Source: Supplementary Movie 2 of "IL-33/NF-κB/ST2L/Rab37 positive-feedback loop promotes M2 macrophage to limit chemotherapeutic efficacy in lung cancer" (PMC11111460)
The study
The authors work on macrophages in lung cancer, on the danger signal IL-33 and on its transmembrane receptor ST2L. They ask how ST2L is moved inside macrophages and whether Rab37, a small GTPase of a family that regulates membrane trafficking, has a part in this.

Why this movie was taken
It is the wild-type Rab37 condition of a live-imaging pair; the other movie shows cells with an RFP-tagged empty vector. RAW264.7 cells (mouse macrophage line) were co-transfected with GFP-tagged ST2L (green) and RFP-tagged wild-type Rab37 (red). Yellow means that green and red signals overlap in the image. Single-panel, time-lapse confocal view; no cell outline or nuclear marker is described. The text does not say whether IL-33 was added for this movie. The printed clock runs from 00:00:00.000 to 00:02:44.266 (about 164 s). Scale bar 20 µm.

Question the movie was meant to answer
Where are the ST2L and Rab37 signals in these cells, and how do their positions, movements and overlap behave over time?

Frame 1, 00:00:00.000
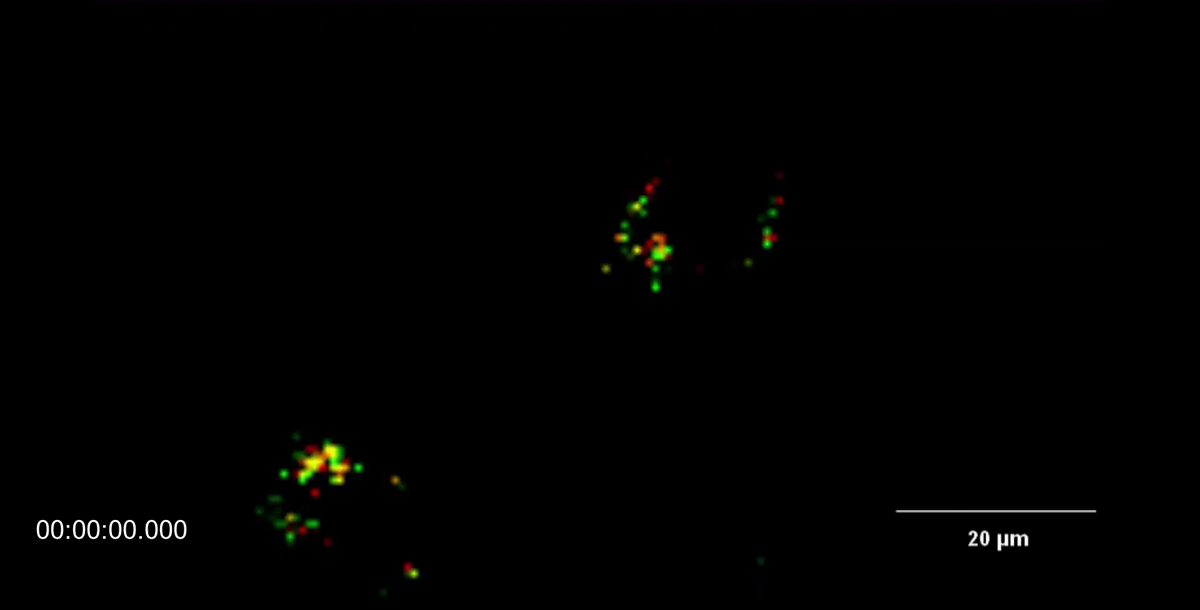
ST2L is a single-pass receptor that macrophages must deliver to the plasma membrane before it can bind IL-33. Like other membrane proteins, it is made in the ER, passes through the Golgi and travels in vesicles; endocytosis can bring it back in to be recycled or degraded. Rab GTPases direct such traffic: GTP-bound, they sit on membranes and recruit motors, tethers and fusion machinery; after GTP hydrolysis, they can be extracted to the cytosol. In other work, Rab37 has been linked to secretory vesicles and exocytosis. Wild-type Rab37 can cycle between both states, so the test here is whether it shares, and moves with, ST2L carriers.

At the start, both proteins are concentrated in puncta, probably vesicles or endosomes, in what are likely two cells. The lower cell gathers many into a compact cluster several micrometres wide, rich in overlap, perhaps near the Golgi or recycling compartment. The upper cell has a smaller mixed cluster and a second string about 11 µm away, possibly flanking an unlabelled nucleus. Other puncta carry mainly one protein, so the association is partial. No continuous surface rim of ST2L is visible, though dim membrane signal could be missed. At this resolution, overlap could mean one carrier or close neighbours; only shared movement would favour the former.

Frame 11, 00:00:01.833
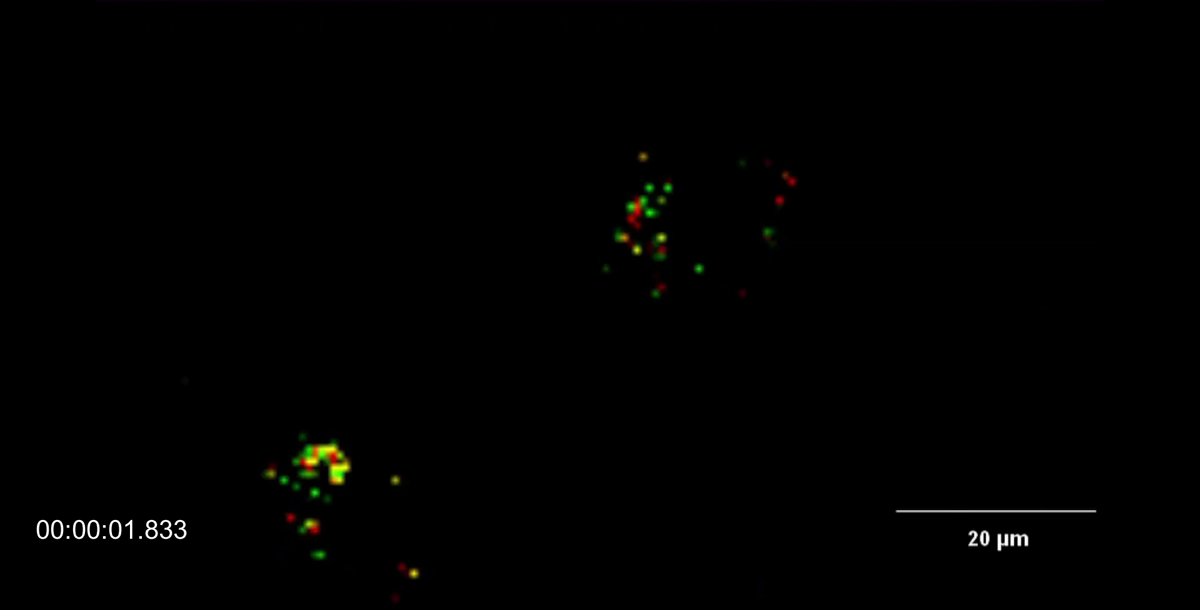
Over these two seconds, the cells keep their overall layout while the smaller puncta within it differ from image to image. The lower cell's cluster stays in place and rich in ST2L–Rab37 overlap, as expected of a stable Golgi or recycling compartment. About 7 µm away, a double-positive punctum stays within roughly half a micrometre of its position, suggesting a docked or slow carrier, although its balance of the two signals varies.

In the upper cell, the dense mixed patch gives way to separate puncta, and the opposite string thins to a few, mostly Rab37-bearing spots. Motor-driven vesicles in other cells travel about 1 µm per second, so carriers could have moved apart or left the thin focal plane. This interval holds only three distinct images, with a fresh one about every 1.4 s, so a punctum present in one and missing in the next cannot be given a lifetime or a path. Weak signal may contribute, and loss of overlap need not mean Rab37 left the membrane. No pair can be followed along a shared path yet, leaving co-transport unproven.

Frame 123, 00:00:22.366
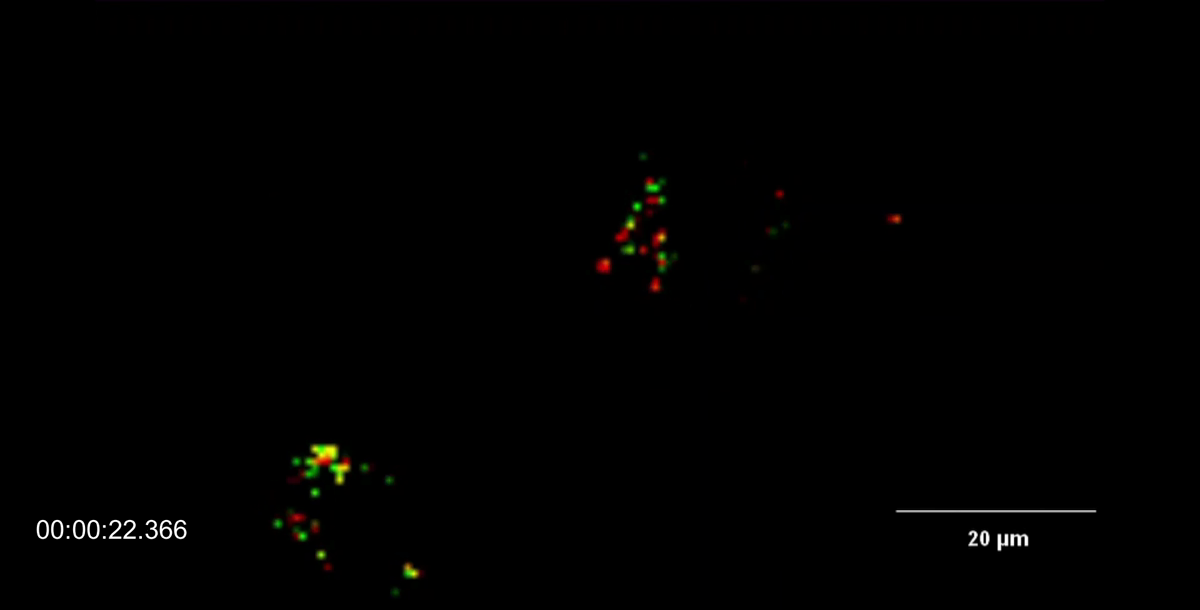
Over these 20 s, both macrophages hold most of their ST2L and Rab37 in anchored compartments rather than sending carriers on visible runs. The lower cell's main cluster stays put and keeps its overlap, and an outlying punctum about 14 µm away also persists, sometimes double-positive, sometimes mostly Rab37. In the upper cell, two Rab37-rich puncta at the near patch's lower edge stay in place for many seconds; one brightens, possibly by recruiting Rab37 or settling into focus, with little ST2L.

ST2L and Rab37 therefore probably meet on tethered endosomes or storage vesicles, though the fluctuating balance could reflect weak signal as much as exchange. The patch break-up and string thinning noted earlier now look like fluctuation, since similar puncta come and go along the same arc, probably around the nucleus or beneath the cell edge. A Rab37-rich spot well beyond that arc has no visible path from the cell, so it is not evidence of export.

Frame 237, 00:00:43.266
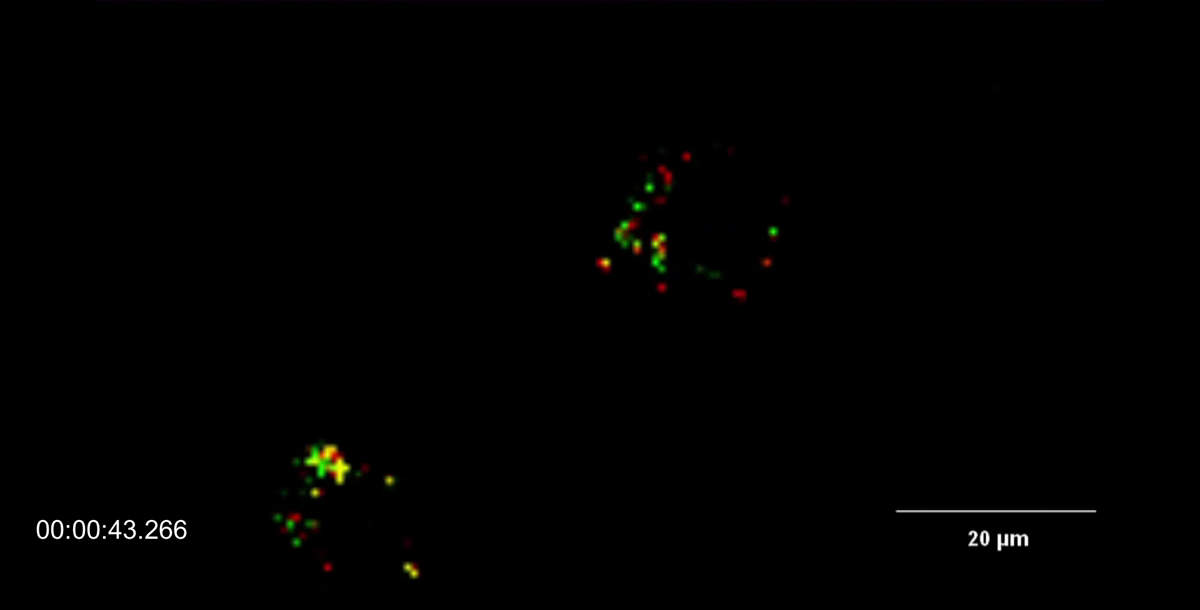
Both macrophages keep their main ST2L–Rab37 compartments anchored, while the balance of the two proteins changes at fixed sites. In the upper cell, the outermost near-patch punctum is mostly Rab37 until 31 s, apart from a double-positive moment at 27 s, then shows ST2L in every image from 32 s without moving. ST2L could be arriving by fusion, but an adjacent vesicle drifting into focus would look the same. Just below the lower cell's cluster, a site carries both proteins at 22 s, mostly ST2L near 30 s and both again at 39 and 43 s. It therefore flickers rather than acquiring Rab37, and a single double-positive moment means little.

The distant Rab37-rich spot stays for several images and creeps about 1 µm outward until 29 s. After one empty image, a spot lies about 5 µm closer to the upper cell at 32 s, carrying some ST2L in several images until 39 s and only faintly visible at 42 s. A single carrier would have had to reverse and travel at about 1.6 µm/s, possible for motor transport along an unseen process, but two separate vesicles fit equally well. Upper-cell puncta now trace a fuller ring, probably around the nucleus or beneath the cell edge.

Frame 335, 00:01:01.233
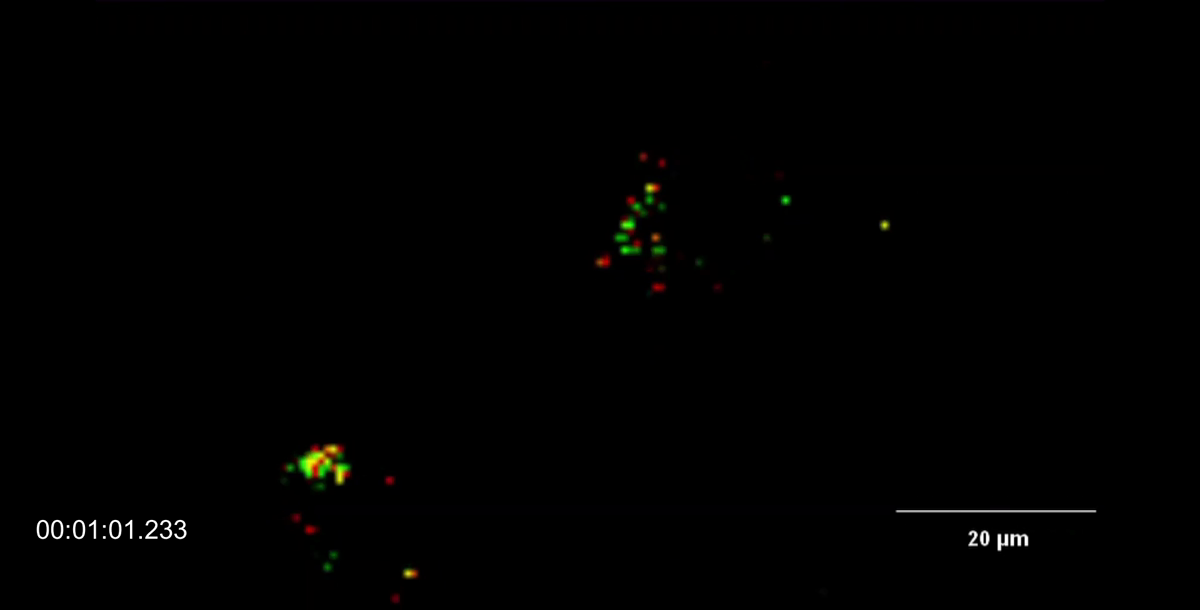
Both macrophages keep ST2L and Rab37 together at anchored sites, but the pairing at individual sites is reversible in appearance. In the upper cell, the site at the near patch's lower edge, earlier Rab37-rich, shows strong ST2L at 46 s, mostly Rab37 at 52 s, both at 55–58 s, then Rab37 again, without travelling. The outermost punctum also loses and regains ST2L, so its earlier gain was not lasting acquisition. Repeated fusion and budding could do this, but vesicles bobbing through focus or weak, noisy signal is simpler.

The lower cell's main cluster and its outlying punctum, about 14 µm away, stay largely double-positive, the best evidence here for a durable shared or closely apposed compartment. A nearer punctum turns mostly Rab37.

At 61 s, a compact double-positive spot lies about 10 µm beyond the upper cell's far arc. Rab37-only spots precede it at 56 and 60 s, each about 2 µm from the next, so one carrier in an unseen process may be moving there with ST2L only sometimes detected. The sightings are too sparse to prove co-transport, and none shows release.

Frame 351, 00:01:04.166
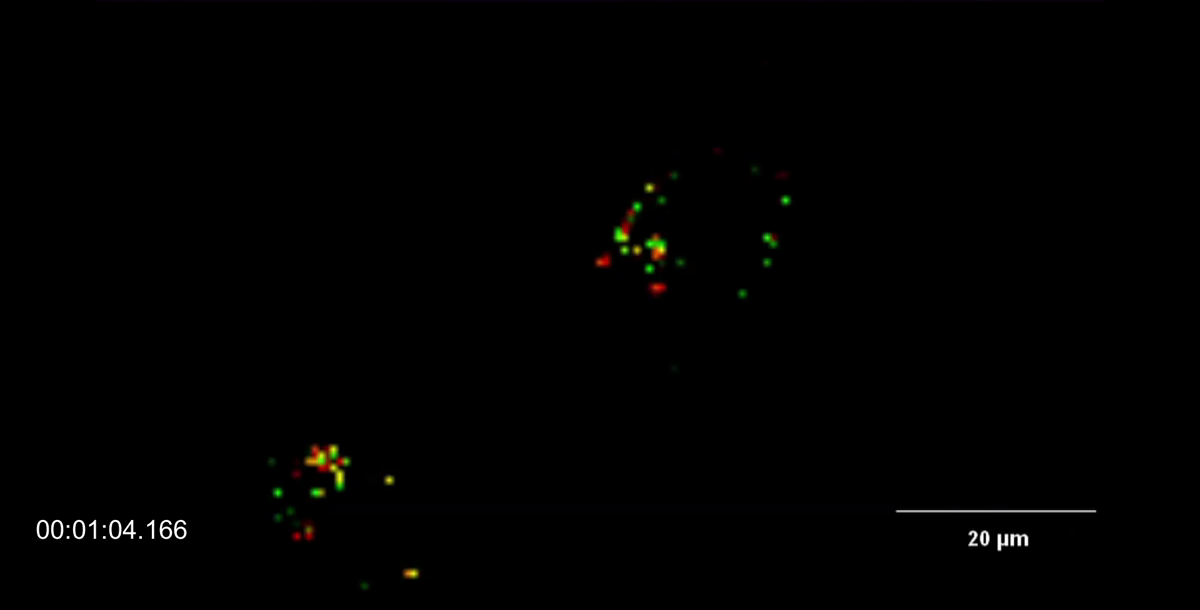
Both macrophages keep ST2L and Rab37 in anchored compartments, and the pairing again shifts at fixed sites rather than along routes. In the lower cell, the punctum about 7 µm from the cluster, mostly Rab37 at 61 and 63 s, is double-positive at 64 s without moving, so its earlier loss of ST2L was not lasting. The main cluster loses some of its ST2L-rich side, but its double-positive lower edge and the outlying punctum persist, which fits stable shared or closely apposed membranes. ST2L puncta appear beside the cluster at 64 s, but no connecting path shows that they budded from it.

In the upper cell, the far arc shows several mainly ST2L puncta at 64 s. One persists at a fixed place throughout with little Rab37, so some ST2L compartments probably carry little of it. At the near patch's lower edge, ST2L rises at 63 s and fades by 64 s, more like focus or signal fluctuation than stable cargo transfer.

The distant double-positive spot is gone by 63 s, with no visible departure, weakening its case as a shared carrier.

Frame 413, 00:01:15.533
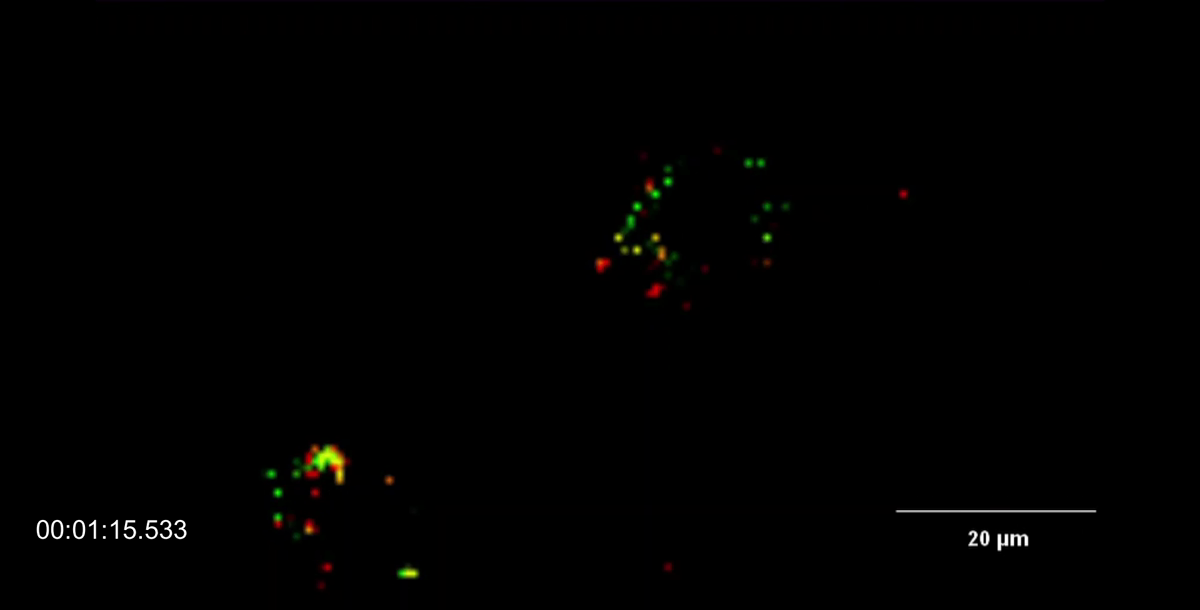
Both macrophages keep their ST2L and Rab37 compartments anchored. The lower cell's cluster looks like one continuous double-positive arch at 75 s, but a similar arch was present at 66 s and fragmented in between. It is therefore probably one persistent compartment, perhaps Golgi or recycling membrane, rather than vesicles newly fusing. Its outlying punctum also remains, usually double-positive, while the nearer one alternates between the two proteins at a fixed site.

In the upper cell, the outermost punctum and the near patch's lower edge, about 6 µm apart, both show more ST2L near 66, 70 and 74 s and less between. A shared shift in focus could do this, but a few coincidences in so flickering a signal could also be chance.

A Rab37 spot holds one place at 68–70 s, about 8 µm below the outermost punctum. About 12 µm beyond the far arc, a double-positive spot at 72 s is followed within 1 µm by Rab37 alone at 75 s, some 3 µm from where a double-positive spot lay at 61 s. Repeated sightings on the same outskirts suggest vesicles in unseen processes or a neighbouring cell rather than random noise, and do not demonstrate export.

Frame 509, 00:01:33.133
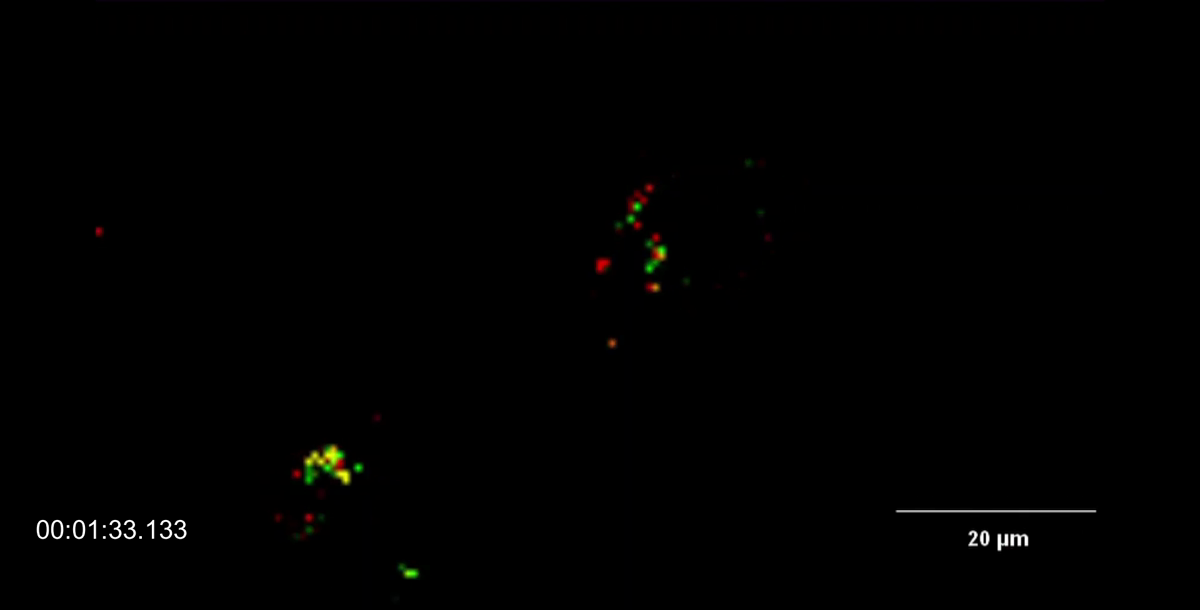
Both macrophages keep ST2L and Rab37 in stationary compartments, with apparent pairing varying site by site. In the upper cell, the outermost punctum is double-positive at 78–82 s and 86–92 s, but mostly Rab37 near 85 s and at 93 s. The near patch's lower edge shows both proteins at 79 s, is mostly Rab37 from 81 to 92 s, then regains ST2L at 93 s, just as the outermost punctum loses it. The two sites therefore do not vary together here, so vesicle bobbing, weak signal or cargo exchange at each site could explain the changes better than one shared focus shift.

The lower cell's cluster and outlying punctum persist, still supporting long-lived shared or closely apposed membranes, although the punctum is mainly ST2L at 93 s. The nearer punctum flickers between the two proteins until about 85 s and is then absent or faint; it may have left focus, since no departure path is visible. A double-positive spot lies about 8 µm beyond the upper cell's outermost punctum at 93 s. It is close to where faint ST2L was seen at 77 s and Rab37 at 68–70 s, so it may be one slow peripheral carrier, though the gaps leave this a guess.

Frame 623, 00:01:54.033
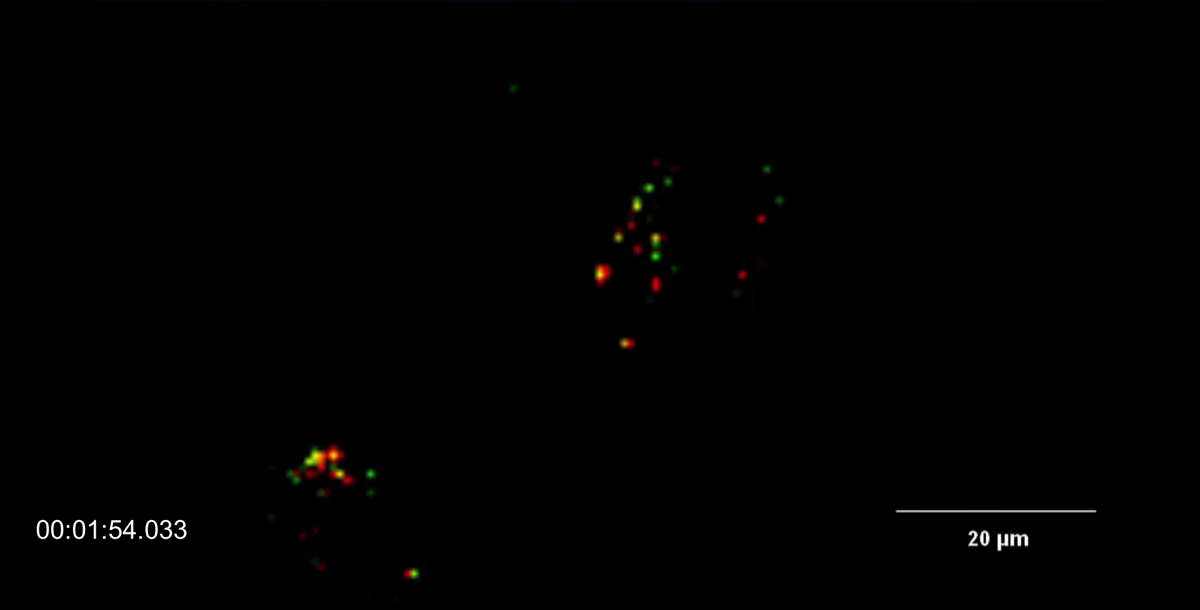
A punctum below the upper cell now gives the first trackable sign that ST2L and Rab37 travel together. From 93 to 114 s it glides about 1.5 µm in one direction, toward the far-arc side, at about 0.07 µm/s. It shows both proteins at 93, 98, 108 and 114 s, Rab37 alone at 100–104 s, and drops out or fades at 107 and 110–113 s. This is far slower than a motor run, so it fits a tethered carrier being dragged, perhaps in a process or along the creeping cell edge. ST2L seen intermittently on one path favours a shared carrier, although two adjoining vesicles could be carried along together.

The upper cell's outermost punctum supports the same idea. ST2L is back by 95 s and present with Rab37 in every image to 114 s, both signals shift outward by about 0.7 µm while the near patch's lower edge stays put, and its Rab37 signal is now several times stronger than at the start. About 3 µm beyond it, a new Rab37-only site appears at 100 s.

The lower cell's main cluster persists with overlap. Its outlying punctum alternates between Rab37 and ST2L, with the signals side by side at 114 s, so neighbouring vesicles or membrane subdomains are plausible there.

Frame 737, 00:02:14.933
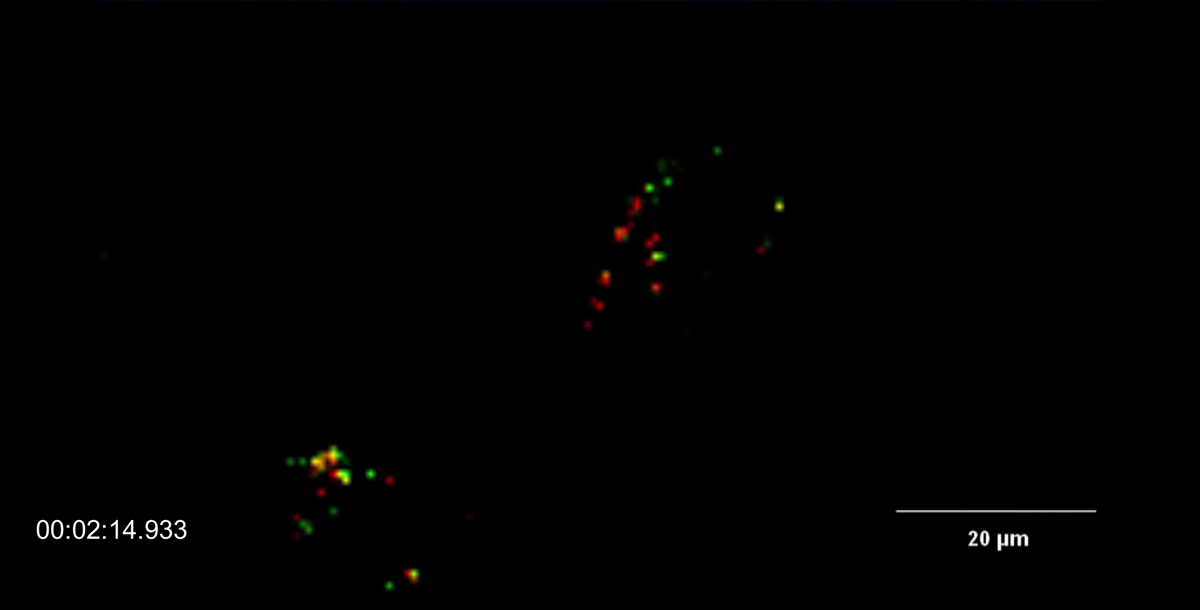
The slow carrier below the upper cell continues along the same line for about another 1 µm by 130 s, at roughly 0.06 µm/s, and shows both proteins at 119, 123–125 and 129–130 s before it drops out at 132–135 s. Shared slow displacement with recurrent pairing is the best evidence so far that ST2L and Rab37 occupy one moving compartment, though adjoining vesicles remain possible. It neither fuses nor reaches a visible surface, so its loss probably means leaving focus.

The outermost punctum keeps both signals in nearly every image from 114 to 134 s and continues its outward creep by less than half a micrometre, as a tethered endosome or storage vesicle would. Beyond it, a file of puncta extends about 5 µm by 128 s, mostly carrying Rab37. The first site, already visible earlier, shows strong ST2L at 131–132 s, and the farther one carries both at 128 s, then mostly Rab37. Vesicles may be settling along a track or cell edge, or that edge may be entering focus; no carrier is seen leaving the parent punctum.

About 14 µm outside the near patch, another peripheral punctum appears in successive images from 121 to 126 s, with both proteins at 124 s. The lower cell's cluster keeps its overlap. Its outlying punctum is double-positive again from 126 s, while ST2L puncta nearby at 121 and 134 s support neighbouring vesicles as one source of its changing balance.

